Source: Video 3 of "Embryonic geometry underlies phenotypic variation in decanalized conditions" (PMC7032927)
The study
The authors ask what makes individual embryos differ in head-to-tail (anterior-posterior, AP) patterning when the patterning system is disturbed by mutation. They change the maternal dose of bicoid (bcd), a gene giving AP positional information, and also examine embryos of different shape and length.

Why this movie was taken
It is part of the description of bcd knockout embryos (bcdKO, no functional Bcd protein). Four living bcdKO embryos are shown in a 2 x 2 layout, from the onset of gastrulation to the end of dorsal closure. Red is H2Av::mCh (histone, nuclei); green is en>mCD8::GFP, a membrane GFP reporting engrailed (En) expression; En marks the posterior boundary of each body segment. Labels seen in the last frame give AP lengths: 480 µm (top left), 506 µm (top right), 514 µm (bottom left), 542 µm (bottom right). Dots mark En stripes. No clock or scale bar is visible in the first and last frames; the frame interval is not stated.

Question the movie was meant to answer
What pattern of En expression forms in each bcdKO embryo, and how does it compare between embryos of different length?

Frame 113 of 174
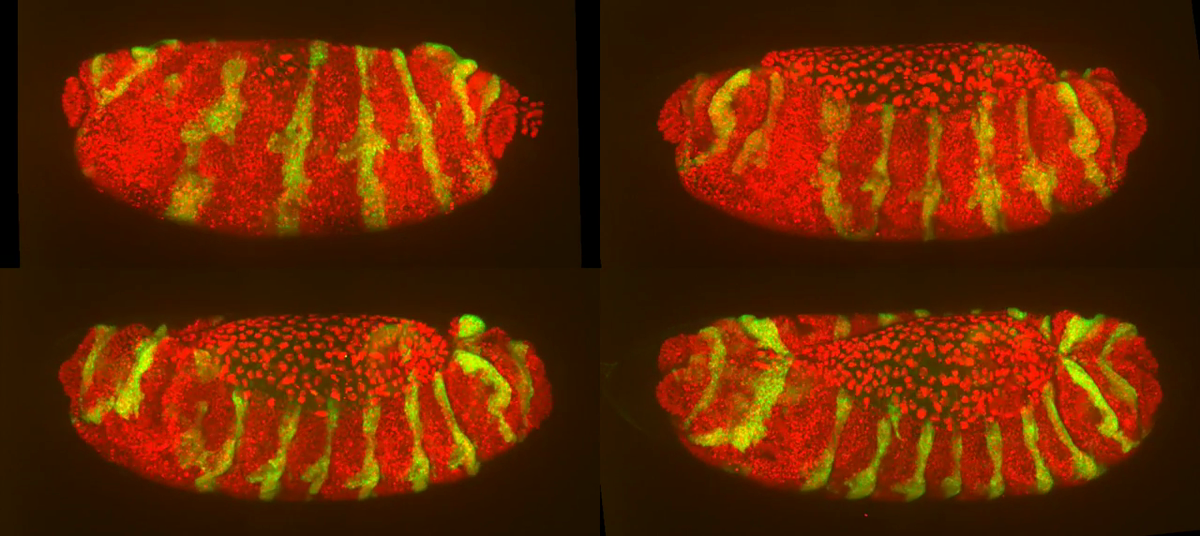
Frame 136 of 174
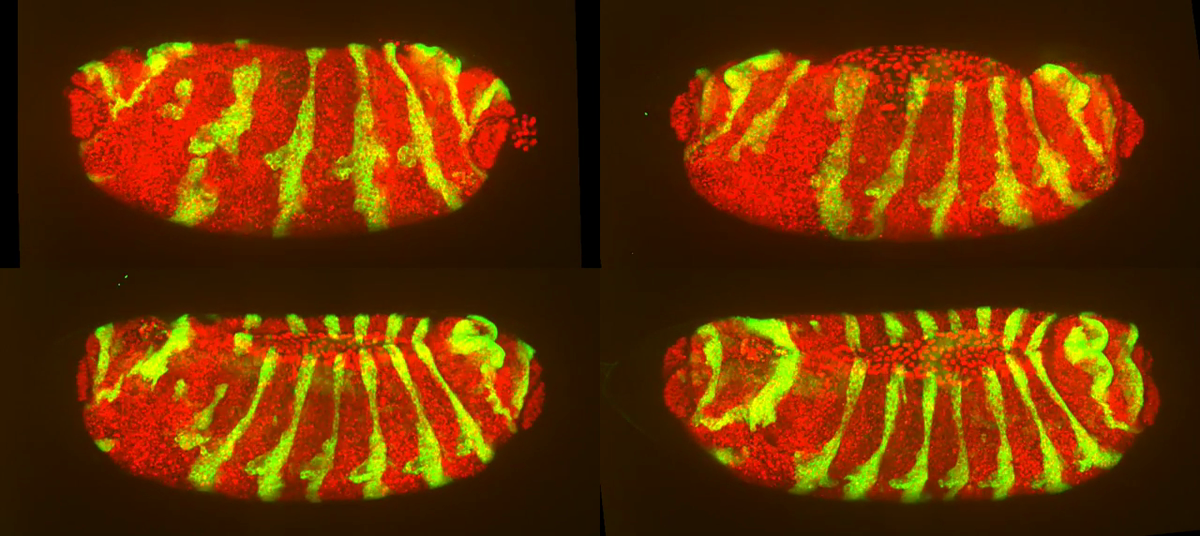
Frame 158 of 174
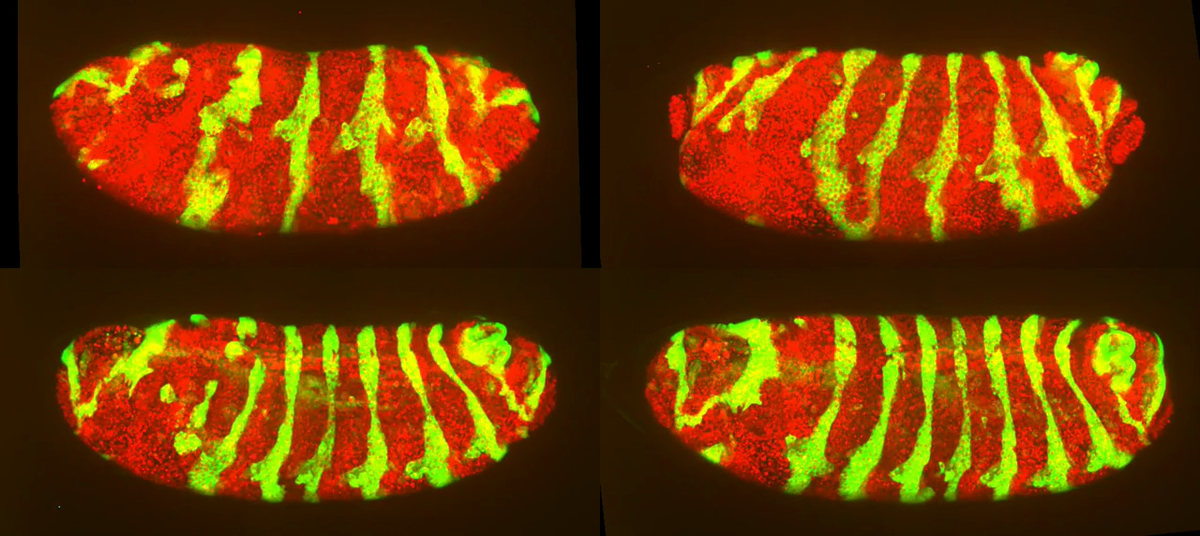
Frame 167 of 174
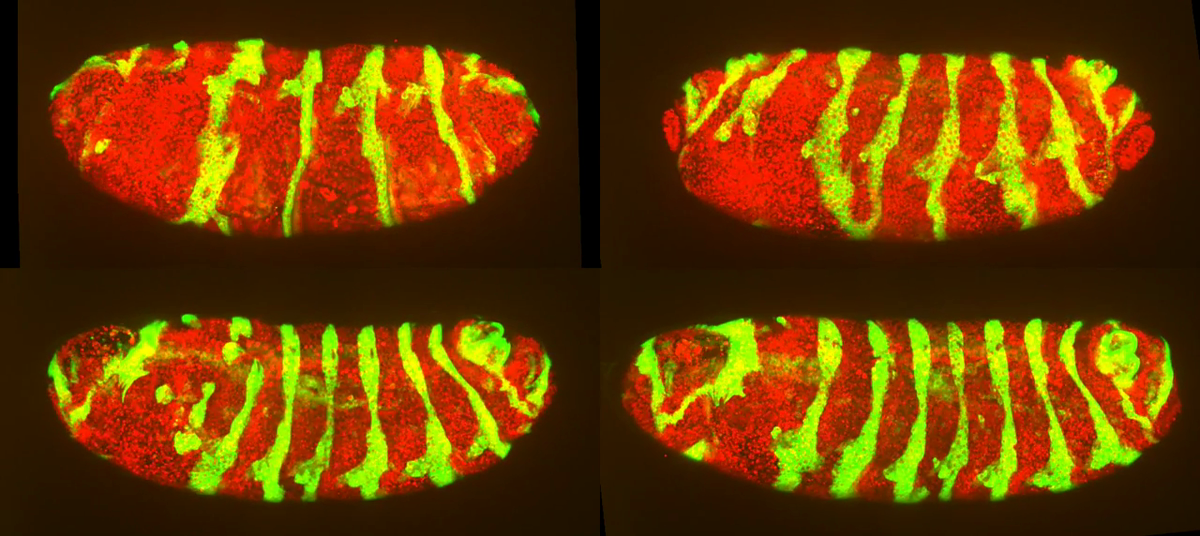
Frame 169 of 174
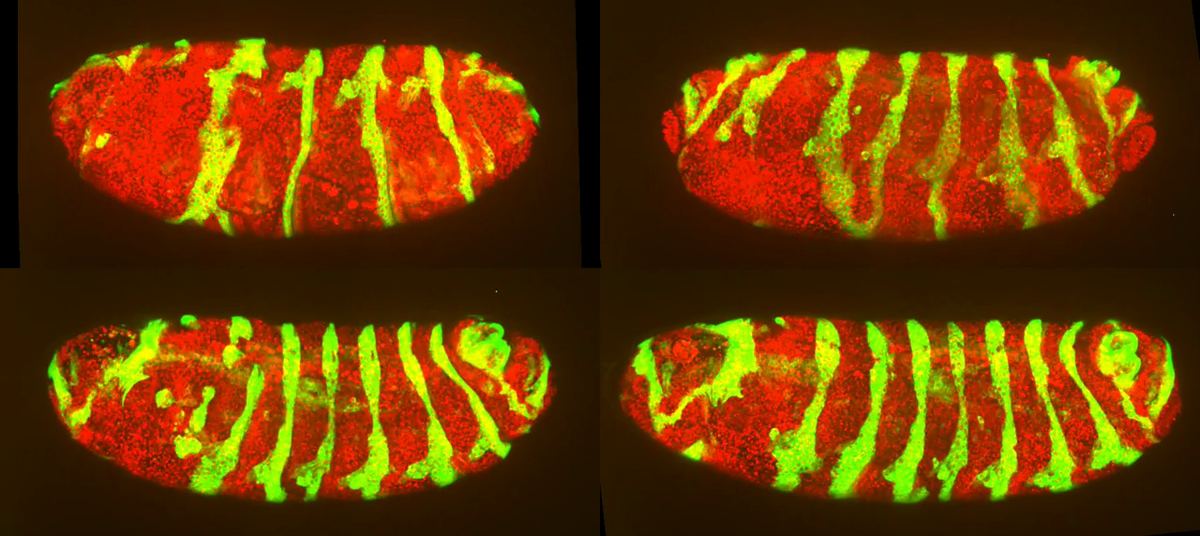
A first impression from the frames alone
Trunk domain covers a similar fraction of every embryo but is divided into 5, 6, 7 or 8 parts. Seen: 5, 6, 7 and 8 dots at 480, 506, 514 and 542 µm. My rough reading from the contact sheet puts the first dot about 28-32% from the head end, and first to last dot spans about 65-70% of the body in every embryo. The domain therefore nearly scales while average spacing falls in longer embryos. Inference: length may change how many subdivisions the gap and pair-rule network makes inside a roughly scaled domain, rather than adding constant-width segments. A length range of about 13% going with 60% more stripes suggests switching between discrete states. With one embryo per length this is only an association.

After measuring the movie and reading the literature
Longer Bicoid-less embryos have more, narrower segments
In four of four filmed fly embryos lacking Bicoid, the longer the embryo the more and the narrower the segments in a trunk taking up roughly two thirds of the body, but the paper's still images of five embryos with a second gene (fat2) also knocked down, most of them much shorter, show the trunk itself shrinking, so this is not a general rule.

What cannot be settled comes first. There is one embryo per length, no gap gene seen together with Engrailed, and no cell count per segment, so this movie cannot test a mechanism. The one wider test I could make, five still images from the same paper, went against the reader's rule.

Bicoid-less embryos lose head and thorax and form a variable number of abdominal segments. The first reader saw 5, 6, 7 and 8 marked Engrailed stripes in a similar fraction of four embryos and inferred that length changes how a scaled domain is divided.

In 4 of 4 embryos the numbers mostly hold. The first dot lies at 28-32% of length and the span is 63-69% in projection. Along the ventral curve it is 53-63% and largest in the longest embryo, so scaling is approximate. Mean spacing falls from 76 to 53 µm, and the last five stripes alone show the same. Peaks found without the dots match the dot count in 62 of 80 profiles from frames 94-114; 18 do not, and later profiles are messier. At frame 104 spacing is 68, 52, 50 and 42 µm. Spacing in the shortest embryo still grows afterwards, so late stretching adds to the difference. A one-stripe miscount would blur neighbouring embryos.

The general inference fails at shorter lengths. In five fat2RNAi, bcdKO images with 2 to 6 stripes, the marked trunk grows from about one fifth to nearly three fifths of length while spacing stays near 55-70 µm (by eye). The gap between the two Hunchback bands is likewise about 35% of length in the shortest embryos and 48% at 457-517 µm. Near-scaling is seen only in the upper range. Fat2RNAi also changes shape, so the series are not equivalent.

The likeliest cause, untested here, is the authors' own: terminal signals place Hunchback bands in a non-scaled manner, and the room between decides which gap domains and how many segments form. Count against length and gap boundaries against length are already plotted; the two remaining bcdKO supplements show varied cuticles and failed Krüppel or Giant, without stripe spacing. An expanded trunk in bcd-depleted embryos was measured before.

What is left as new is small: spacing numbers, and a possible contrast between natural-length and fat2RNAi embryos. Discrete switching is not shown; six stripes occur over about 502-530 µm, and the five readable embryos outside the movie correlate at r = 0.74, p = 0.16. Measuring spacing in cells across the authors' recordings would decide it.

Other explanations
1. Scaled domain with variable subdivision at all lengths: about 7%. Against: Fig 5G embryos with 2, 3, 4, 5, 6 stripes have dotted spans of about 0.21, 0.31, 0.42, 0.54, 0.58 of length and mean gaps of about 70, 58, 56, 62, 59 µm, the reader's own refuting case. Limits: dots read by eye; lengths of the last three taken from Fig 5H; fat2RNAi also widens embryos. For: the four movie embryos.
2. Constant-width segments in a growing domain: about 10% within natural lengths (the movie's 76 to 53 µm is against it); it fits the Fig 5G set well.
3. Late stretching of fewer segments to fill the shell: about 20% as a contributor. The order is already there at frames 94-114, but mean spacing in the 480 embryo does grow, about 63 to 73 µm between frames 94 and 114 in the main bands and 76 µm at the end, so late stretching does add to the difference. Earlier than frame 94 not measured.
4. Annotation, forked or fused anterior stripes (480 and 506 embryos): may shift a count by one; unlikely to make the four-embryo order, as peaks independent of dots give the same counts in 62 of 80 profiles.
5. Discrete switching: not testable from integers; six stripes occur over about 502-530 µm.

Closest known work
Nearest: PMC7032927 (source; opened). Same embryos, same count-length relation, gap boundaries against length, and a mechanism. What is left: stripe spacing and span numbers only.
PMC4302997, Staller et al. 2015 (opened): bcd RNAi; anterior Kr boundary moves from 44% to 27% egg length, gap domains fill 73% of the embryo; some embryos had an extra ftz stripe and were excluded. Same: expanded trunk starting near 27-30%, variable stripe number. Differs: not related to embryo length in the passages read.
PMC9984453 (opened by word search only): gap boundary scaling with Bcd present; cites the source paper.
PMC4686680 (abstract only): size-dependent gap dynamics with Bcd present.
Searches 18, 26, 27, 32, 36 gave nothing closer in titles and openings.

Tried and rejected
Dot artefact: dots sit at real stripes and dot-free peaks agree in 62 of 80 profiles. Unequal magnification: about 5%, too small. Projection: arc-length repeat keeps the spacing trend and weakens exact scaling. Low count by fusion during dorsal closure: not supported at frames 94-114; earlier fusion not tested. Late stretching: not rejected, contributes. Cells per segment: not measured. Discrete steps: not testable with nine readable symbols.

